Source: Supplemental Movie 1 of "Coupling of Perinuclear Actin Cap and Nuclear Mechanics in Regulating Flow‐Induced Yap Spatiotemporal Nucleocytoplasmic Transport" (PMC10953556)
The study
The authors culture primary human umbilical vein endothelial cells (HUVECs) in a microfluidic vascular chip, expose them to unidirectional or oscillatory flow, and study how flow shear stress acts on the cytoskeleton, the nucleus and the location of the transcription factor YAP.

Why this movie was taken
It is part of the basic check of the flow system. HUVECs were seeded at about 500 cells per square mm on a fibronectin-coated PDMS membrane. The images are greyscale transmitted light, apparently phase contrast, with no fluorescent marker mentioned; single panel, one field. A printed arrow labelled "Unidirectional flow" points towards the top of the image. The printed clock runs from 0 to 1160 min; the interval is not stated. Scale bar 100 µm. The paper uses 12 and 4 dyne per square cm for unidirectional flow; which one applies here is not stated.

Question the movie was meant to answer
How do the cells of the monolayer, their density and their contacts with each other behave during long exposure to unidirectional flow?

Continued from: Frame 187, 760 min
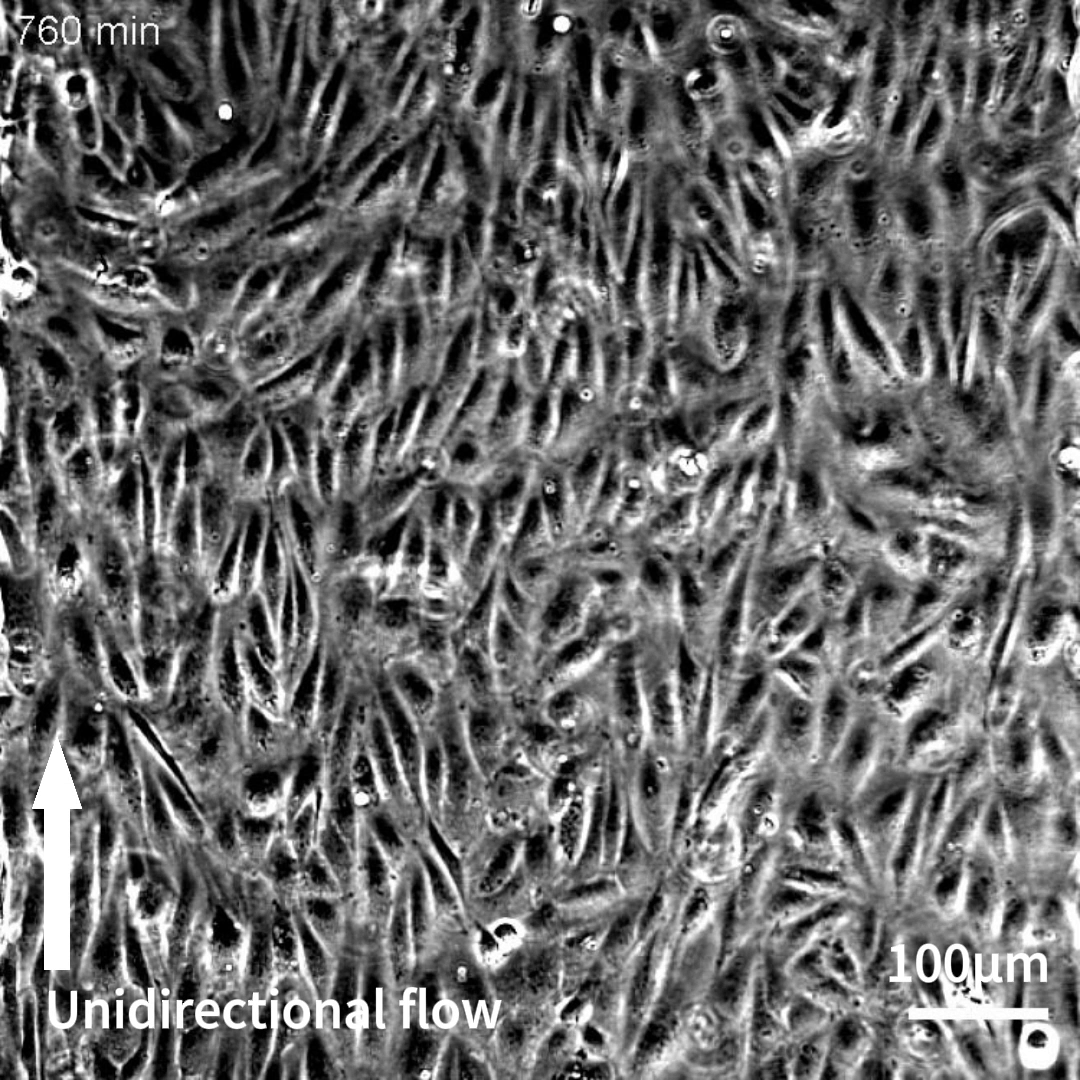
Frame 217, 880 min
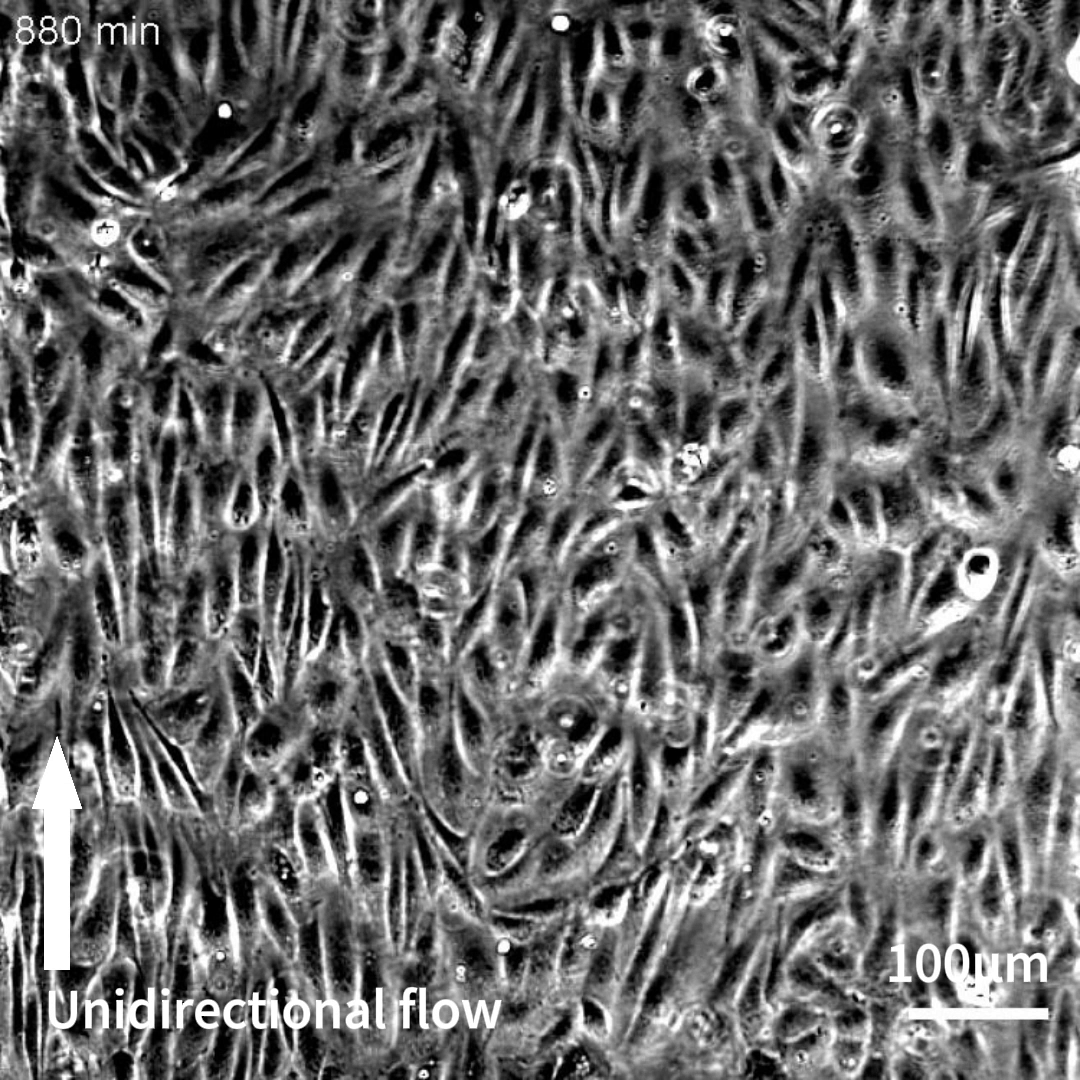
The HUVECs are realigning where crosswise order had persisted, while probable divisions continue in a closed sheet. The right-hand patch that lay across the flow is still recognisable at 800 min, though already loosening; by 840 short, roughly flow-parallel cells occupy much of it, and at 880 only a remnant looks crosswise or broadly spread. The patch thus turned over some 160 min from 720, probably as neighbours shifted together, remodelled actin and junctions, and were replaced by cells arriving from upstream in the moving sheet.

Sheet-wide alignment is levelling off, however, with about 71% of local axes within 30° of flow at both 840 and 880. In the upstream middle, long cells increasingly curve around a group of broader cells, with part of the arc lying across the flow, so local packing can probably still redirect cells. The downstream-left border group also remains oblique.

The contracted pair and the far-right round cell of 760 have flattened by 800. Two others are round at 800: the left one leaves small, close bodies at 840 and flattened cells by 880, favouring mitosis, but the one in the upstream middle is gone by 840 with only lamella at its site, so loss of that cell is possible. The new round cell on the right has a bright tail pointing upstream; retraction during mitosis is likely, but partial detachment remains possible.

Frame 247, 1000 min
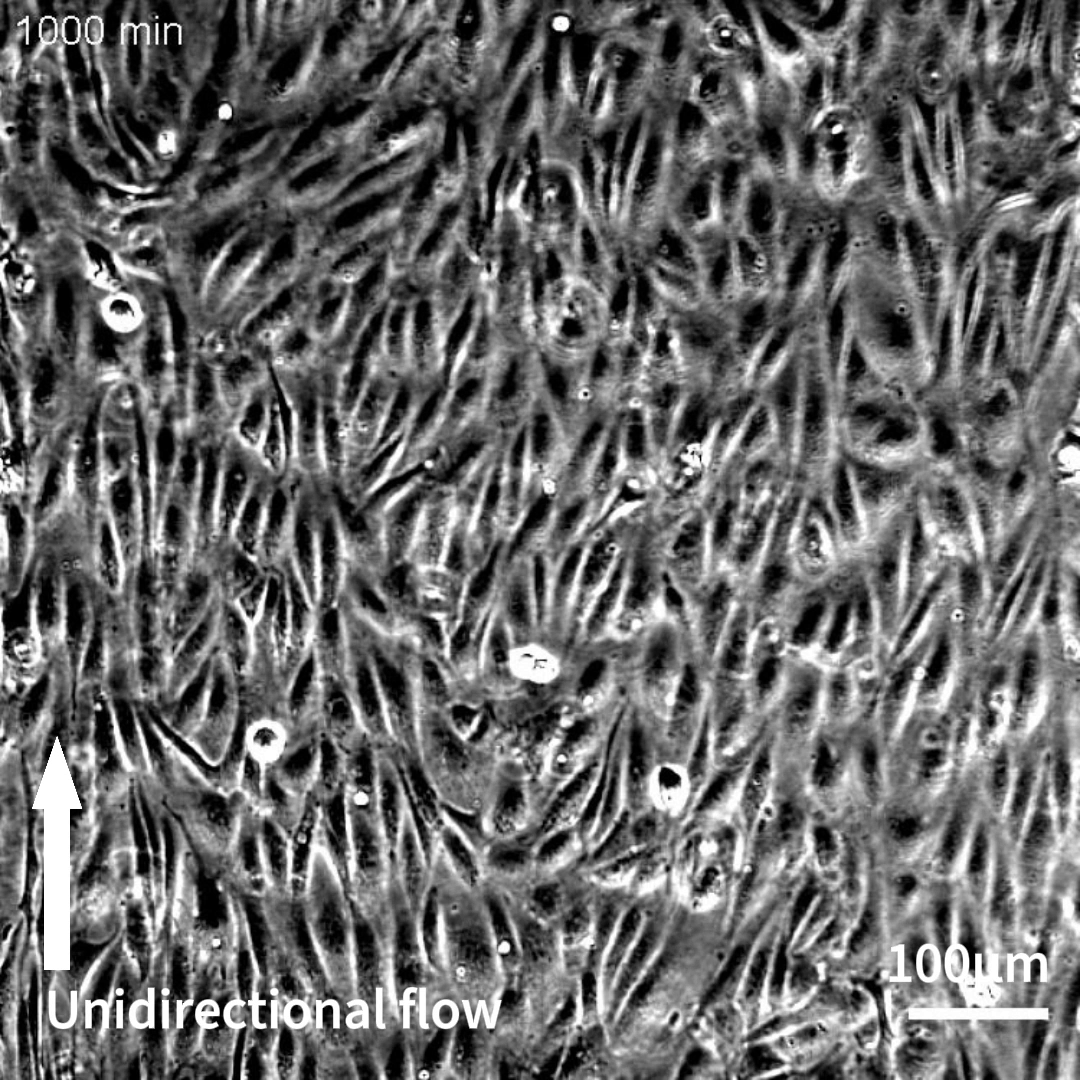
The HUVECs are smoothing out local disturbances in their alignment while probable divisions continue in a closed sheet. In the upstream middle, the long cells arcing around the broader group have separated into shorter, mostly oblique cells by 1000 min, and spindles just upstream of them run closer to the flow axis. Neighbour exchange and adhesion remodelling probably released the arc. The right-hand patch and the core of the downstream-left group, both long crosswise, also turn toward the flow, although the latter's border stays oblique and broad cells persist on the right. Sheet-wide, alignment gains little more, the common axis now leans about 12° off the flow, and net downstream migration slows from about 5 to 3.6 µm/h.

The tailed round cell has given way to flattened cells by 920 while its bright tail stays in place until then, making detachment less likely. Near the middle, one cell narrows at 920, is round at 960 and has flattened into a close pair by 1000; its neighbour, round at 960, becomes a bright body elongated across the flow with dark bars inside, possibly separating chromosomes. Two cells that were narrowing at 960 are round by 1000, and a third is round at far left. Proliferation therefore continues late into flow exposure, without lasting gaps, though net density remains uncertain.

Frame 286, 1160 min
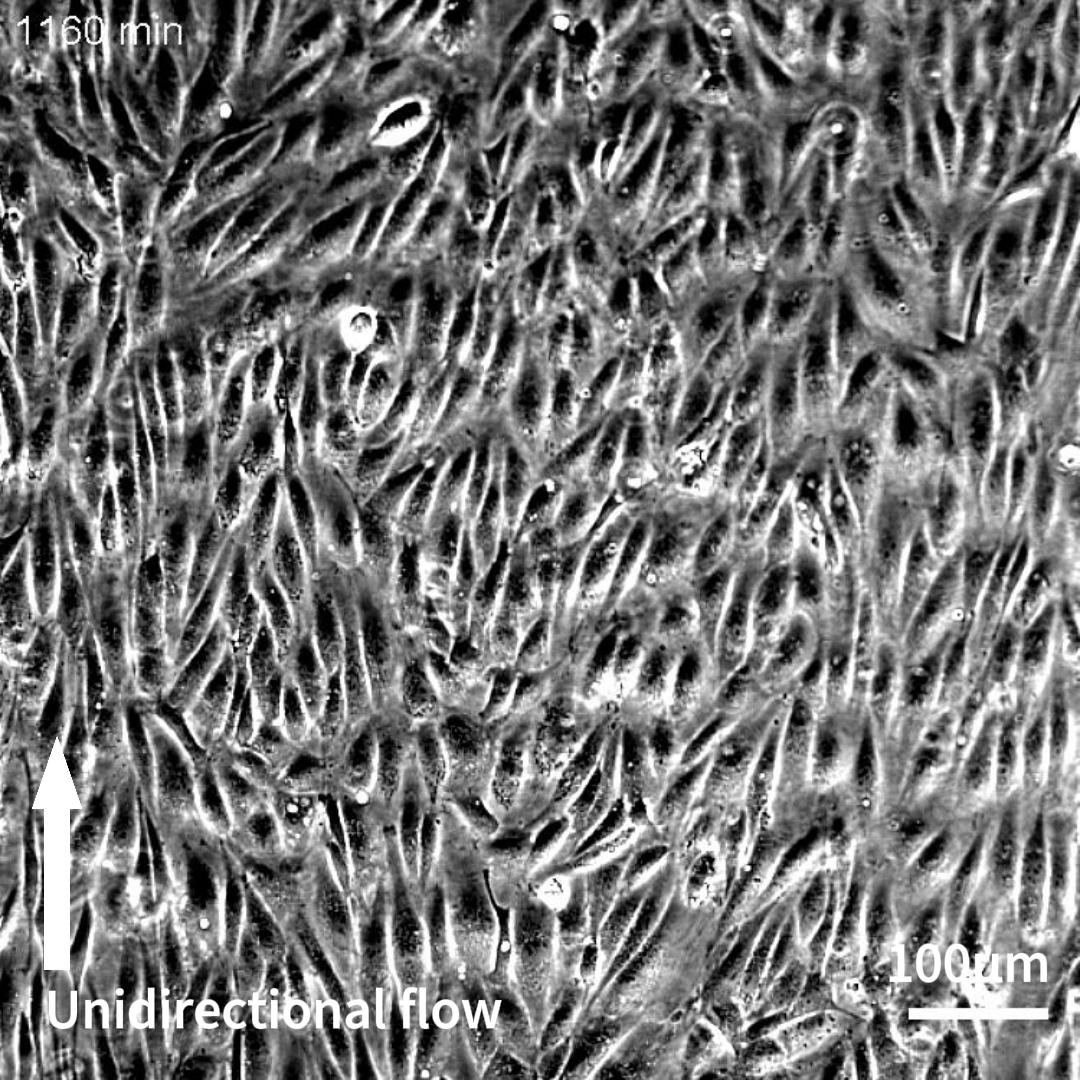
The HUVECs finish this long exposure to flow as a closed, still proliferating sheet, with alignment widespread but incomplete. The round cell right of the middle becomes two bodies stacked along the flow by 1040 min, strong evidence of cytokinesis; one small bright body remains at 1080, and only flattened cells by 1120. Two cells on the left, also round at 1000, look divided by 1040 to 1080 and then respread. A bright, blebbed body on the upstream left at 1040 is gone by 1080 without clear daughters, so an isolated cell may have been lost. Few cells are round at 1120, but by 1160 two have contracted downstream of centre, one a slanted oval that was a slender cell with the same slant, the other round with an upstream process, and a smaller one has contracted in the upstream middle. Their outcome is unseen.

The downstream-left arc has opened into spindles that run along the flow near its core and obliquely at its border, and a rounded, broad cell on the right gives way to narrower neighbours, probably through continued junction and adhesion remodelling. About 73% of local axes lie within 30° of flow, hardly more than at 1000 min, and their common axis now leans about 14° off it. The sheet still moves downstream at about 3.5 µm/h. Sharper focus at 1160 exaggerates cell outlines, so density gain and barrier tightness remain unproven; the layer accommodates divisions without visible widespread loss of cells.

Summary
HUVECs form a single sheet, gripping fibronectin through integrins and one another through VE-cadherin junctions. In other work, junctional sensors convert shear into actin remodelling and alignment. At 0 min the cells were close-packed, polygonal to short spindles, with no common axis. Three things then ran together. Cells repeatedly rounded in place and respread, usually within 40–80 min, and many left close pairs or doublets, so most were probably dividing. The whole layer migrated downstream, at about 2 µm/h in the first 160 min, 5–5.6 µm/h between 280 and 880 min, and 3.5 µm/h at the end. And cells turned toward the flow: local axes within 30° of it rose from 28% at 0 min to 45% at 280, 63% at 640 and 71% at 840, then levelled off at 73% (chance is 33%).

Patches differed in timing. Left-centre and downstream-centre led; a right-hand crosswise patch turned mainly between 720 and 880 min, and the downstream-left core only after 880. An arc upstream of the middle formed by 880 and loosened by 1000. Late on, the common axis leaned about 14° off the flow.

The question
The movie answers most of this. It shows a persistent, confluent monolayer: 0, 280, 640, 880 and 1160 min all show close packing without lasting gaps or widespread cell loss, although a few rounded bodies vanish without visible daughters (by 280, 400, 840 and 1080 min). Contacts are maintained while neighbours exchange and the sheet moves.

Density shows no fall. Automatic counts of dark cell bodies end level to about 20% higher, depending on the threshold, so a net rise is unproven; cells also enter upstream and leave downstream. Phase contrast cannot show VE-cadherin continuity or permeability.

There is no static control, but the paper's oscillatory-flow movie, with the same clock, is a useful comparison. That sheet also stays confluent, yet it does not align with the flow (its axes drift further across it) and has no comparable downstream migration. So time in culture alone probably does not explain alignment or drift here, although this compares only one field with another, and that field began with a different bias.

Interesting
1. Division may follow the mother's shape rather than the flow directly. Most clear pairs lay along the long axis of the mother cell, whether that ran with the flow (600, 720 and 1040 min), obliquely (240, 360 and 600) or across it (one doublet at 720); pairs at 560 and 1000 min were exceptions. Spindles commonly follow interphase shape and adhesion (PMC4169662). As cells elongate, divisions would then become flow-aligned indirectly. Confidence is moderate to low. Labelled chromosomes and junctions, imaged every few minutes, would test this.

2. The sheet migrates with the flow. Downstream movement of endothelial cells is reported in channels and models (PMC7105450), but others report migration against flow (PMC4798962). Active downstream crawling or a slow drag-biased slip of adhesions could both explain it. Confidence in the movement is high, in the mechanism low. Tracking nuclei and Golgi with Rac or myosin inhibitors, at 4 and 12 dyne per square cm, would separate them.

3. The late tilt is consistent: cells lean about 14° to one side, while their migration points within 2° of the flow arrow, which argues against a rotated camera. HUVECs show a strong handedness on ring patterns (PMC9729015), so chirality is possible, but channel geometry or inherited patches could do the same. Confidence is low. Angles across many chips, with PKC activation to weaken chirality, would test it; reversing the flow alone would not, because such a tilt looks the same either way.

